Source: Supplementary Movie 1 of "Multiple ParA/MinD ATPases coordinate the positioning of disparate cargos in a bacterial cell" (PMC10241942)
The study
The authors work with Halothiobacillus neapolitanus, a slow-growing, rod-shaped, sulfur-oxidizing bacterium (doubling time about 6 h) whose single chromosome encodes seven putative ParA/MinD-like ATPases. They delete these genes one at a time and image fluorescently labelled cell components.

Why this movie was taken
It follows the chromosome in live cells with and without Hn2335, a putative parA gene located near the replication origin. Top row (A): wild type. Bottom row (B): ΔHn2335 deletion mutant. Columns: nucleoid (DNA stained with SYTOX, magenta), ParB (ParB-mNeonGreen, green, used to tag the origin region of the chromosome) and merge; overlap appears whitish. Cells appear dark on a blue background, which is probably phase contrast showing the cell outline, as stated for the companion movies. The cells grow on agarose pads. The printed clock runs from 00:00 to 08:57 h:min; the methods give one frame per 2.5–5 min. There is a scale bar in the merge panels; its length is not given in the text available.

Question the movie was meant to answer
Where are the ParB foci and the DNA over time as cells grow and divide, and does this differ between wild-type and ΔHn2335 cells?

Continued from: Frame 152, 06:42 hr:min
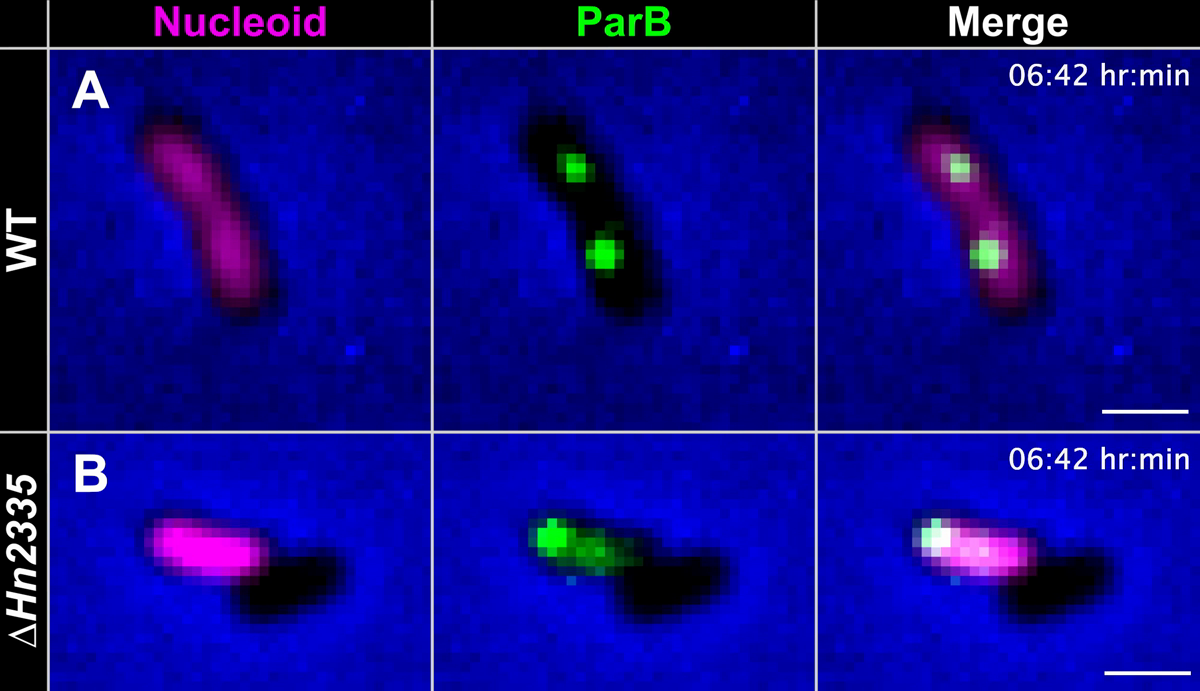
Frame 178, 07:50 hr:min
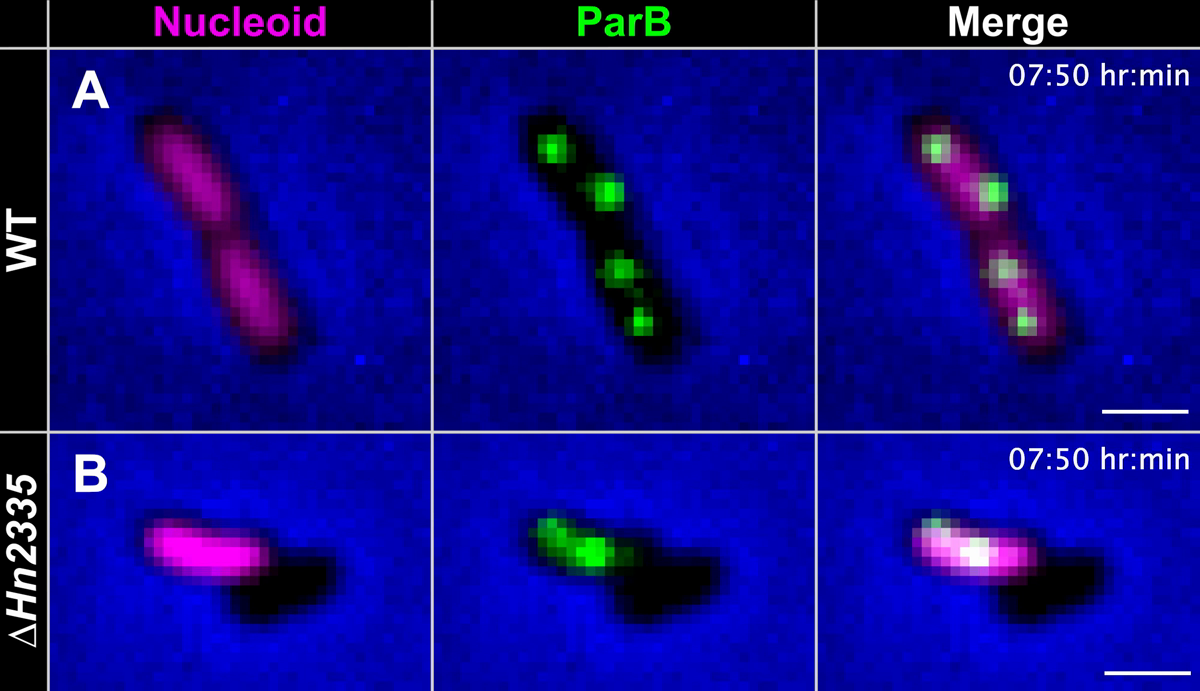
The wild-type cell has begun another round of origin separation before finishing division, so each future daughter will inherit two origin regions. One ParB focus broadens by 06:52 and forms two joined foci by 07:00. The other splits by 07:07, and all four remain distinct in every frame from then on. This near-synchrony, within about 10 min, suggests a shared replication-initiation signal, and the gap of about five hours since the first split is close to one doubling time. These origins part faster and with less backtracking than the first pair, consistent with active partitioning, although replication itself is not visible. Meanwhile the cell lengthens by about a fifth, its waist deepens, and the two nucleoid lobes become almost separate.

In the DNA-filled ΔHn2335 daughter, ParB now usually shows two neighbouring patches, one at the pole and one a little short of the daughter's middle. The inner patch becomes the brighter of the two by about 07:30, without either travelling far, so ParB or focus is shifting between them rather than one origin crossing the cell. The patches never reach opposite halves, which fits duplicated origins without directed separation. The DNA-free sister still shows no growth.

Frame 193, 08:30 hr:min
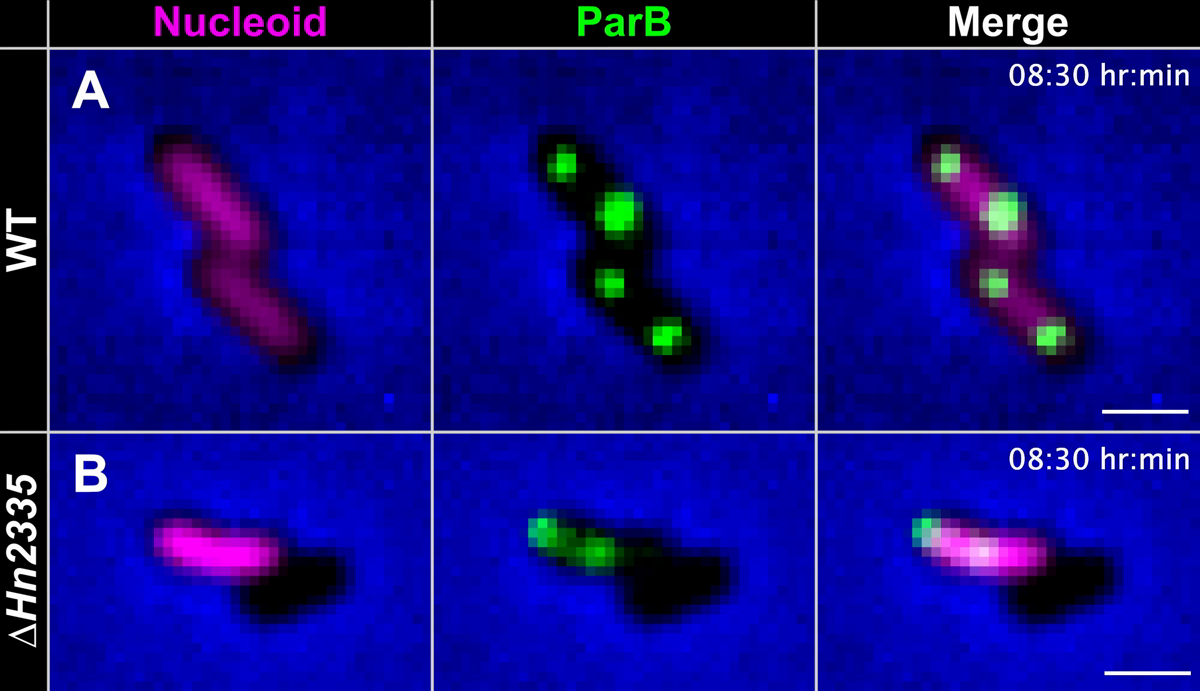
The wild-type cell is entering the last stage of division, with two origins in each future daughter. It starts to bend at the waist by about 08:10–08:17, and by 08:30 the halves are offset sideways. Probably the septum is complete or nearly so, and growth is pushing the daughters past each other; this is more gradual than the mutant's sudden shift, though DNA signal still nearly touches across the junction. The daughters' SYTOX intensities diverge as the bend develops, which could reflect one tilting out of focus or dye retention rather than DNA content. All four ParB foci persist. Spacing in both pairs rises and falls from frame to frame, with an average gain of only about a tenth or two, so neither pair is travelling steadily to the ends of its daughter.

In the DNA-filled ΔHn2335 daughter, ParB dims around 08:00, then stays as two foci from 08:10, one at the pole and one near the middle of the nucleoid. The polar focus is now often the brighter, reversing the earlier balance while their positions hardly change. This supports two origin clusters, still not in opposite halves. The DNA-free sister remains unchanged.

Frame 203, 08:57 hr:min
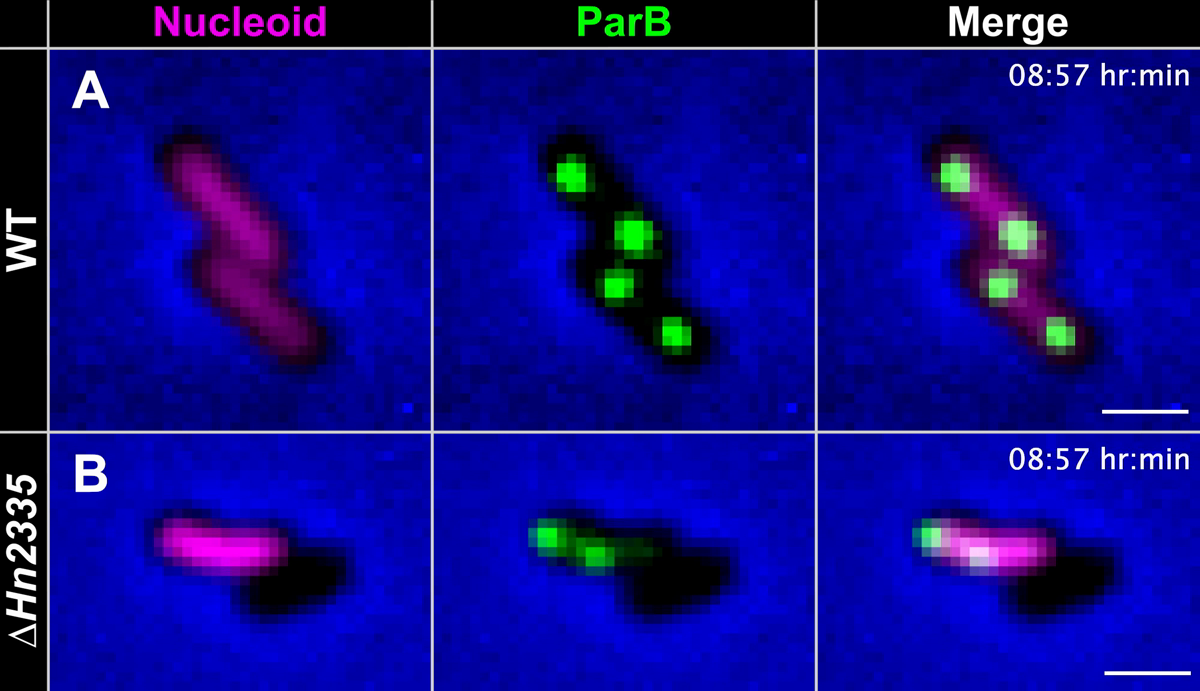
The wild-type cell has probably completed division, giving two daughters that each hold DNA and two origins. After 08:40 the halves slip farther past each other, so that by 08:57 their inner ends lie side by side, supporting a closed septum with growth pushing the daughters apart. Within each daughter, the two ParB foci draw closer by 08:35-08:40, part again by 08:45, and end roughly half a daughter's length apart, near its quarter positions, with little net gain in spacing. Thus each daughter repeats the mother's arrangement, with origins held near the middles of opposite halves, not pulled to the poles. The sister cells' inner foci almost meet at 08:45, but that reflects the daughters lying alongside each other, not origins rejoining.

In the DNA-filled ΔHn2335 daughter, one ParB focus stays polar and the other near the middle, with only fluctuating brightness; its sister still shows neither DNA nor ParB. The contrast supports Hn2335 acting as the chromosomal ParA, although one cell per genotype cannot show how often segregation fails.

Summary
*H. neapolitanus* probably passes on its chromosome by ParA-guided movement of ParB-marked origins, before dividing its bulk DNA. The wild-type cell starts with one ParB focus near mid-cell. The focus stretches along the cell axis by 01:37, and two origins stay resolved from about 02:25. They fluctuate, but come to average near the quarter positions of the lengthening cell rather than moving to the poles. The nucleoid divides hours later, becoming bilobed by 06:30–06:42. Both origins split again at 07:00–07:07, and by 08:57 two probably separate daughters each hold DNA and two ParB foci.

The ΔHn2335 cell grows at about the wild-type rate until near 02:47, then hardly lengthens, but its ParB stays in one cluster at or near one pole. SYTOX appears gradually over the first hour or so, most simply through slow dye entry. Between about 03:25 and 04:47, DNA leaves the half lacking ParB as the other half brightens. Between 05:20 and 05:22 the halves snap apart, leaving one daughter with all the detectable DNA and one with none. ParB in the DNA-filled daughter later forms two neighbouring foci, one polar and one near the middle, that never occupy opposite halves. This daughter grows far less than wild type, and its sister not at all.

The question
The movie answers this clearly for these two cells, but only partly for the genotypes. In wild type, ParB foci lie on the nucleoid, go from one to two to four, and are shared equally with the DNA (00:00, 04:47, 07:07, 08:57). In ΔHn2335, ParB stays at or near one pole while DNA first spans the cell (01:37), then occupies almost only the ParB-containing half (04:47). Division leaves a sister without detectable DNA or ParB (06:42, 08:57). This fits Hn2335 being the chromosomal ParA. One cell per genotype cannot give a failure rate, and without complementation or direct imaging of Hn2335, the mechanism remains inferred.

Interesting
First, the mutant's DNA moves across the waist, mostly within about 30 min, as one half loses some 70% of its signal and the other gains nearly as much. A septal FtsK/SpoIIIE-like translocase could be rescuing trapped DNA: in E. coli, FtsK moves up to 80% of a chromosome at about 1,700 bp/s, into the compartment holding the origin (PMC5345879), matching the direction toward ParB here. I am confident of the transfer, but the motor is a guess. Imaging labelled FtsK with a membrane dye, and inactivating its motor, would test it.

Second, both wild-type origins split within about 10 min of each other, before the daughters separate and about five hours after the first split. Replication may restart on a shared signal before division ends. I am moderately confident, since ParB splitting is only a proxy. Labelled replisomes and DnaA, with origin-to-terminus ratios, would test it across many cells.

Third, mutant ParB usually sits within about a tenth to a sixth of the cell length from one pole, yet moves inward for a while around 02:25 and returns. Without ParA, a polar factor may hold the origin, or the nucleoid may push it outward. In *Vibrio cholerae*, polar anchoring of the chromosome 1 origin is lost without its own ParABS system (PMC9140986), so an anchor that works without ParA should not be assumed. I am confident of the position, not the cause. Independent *parS* labelling, mobility tracking and deletion of candidate polar anchors could distinguish these.

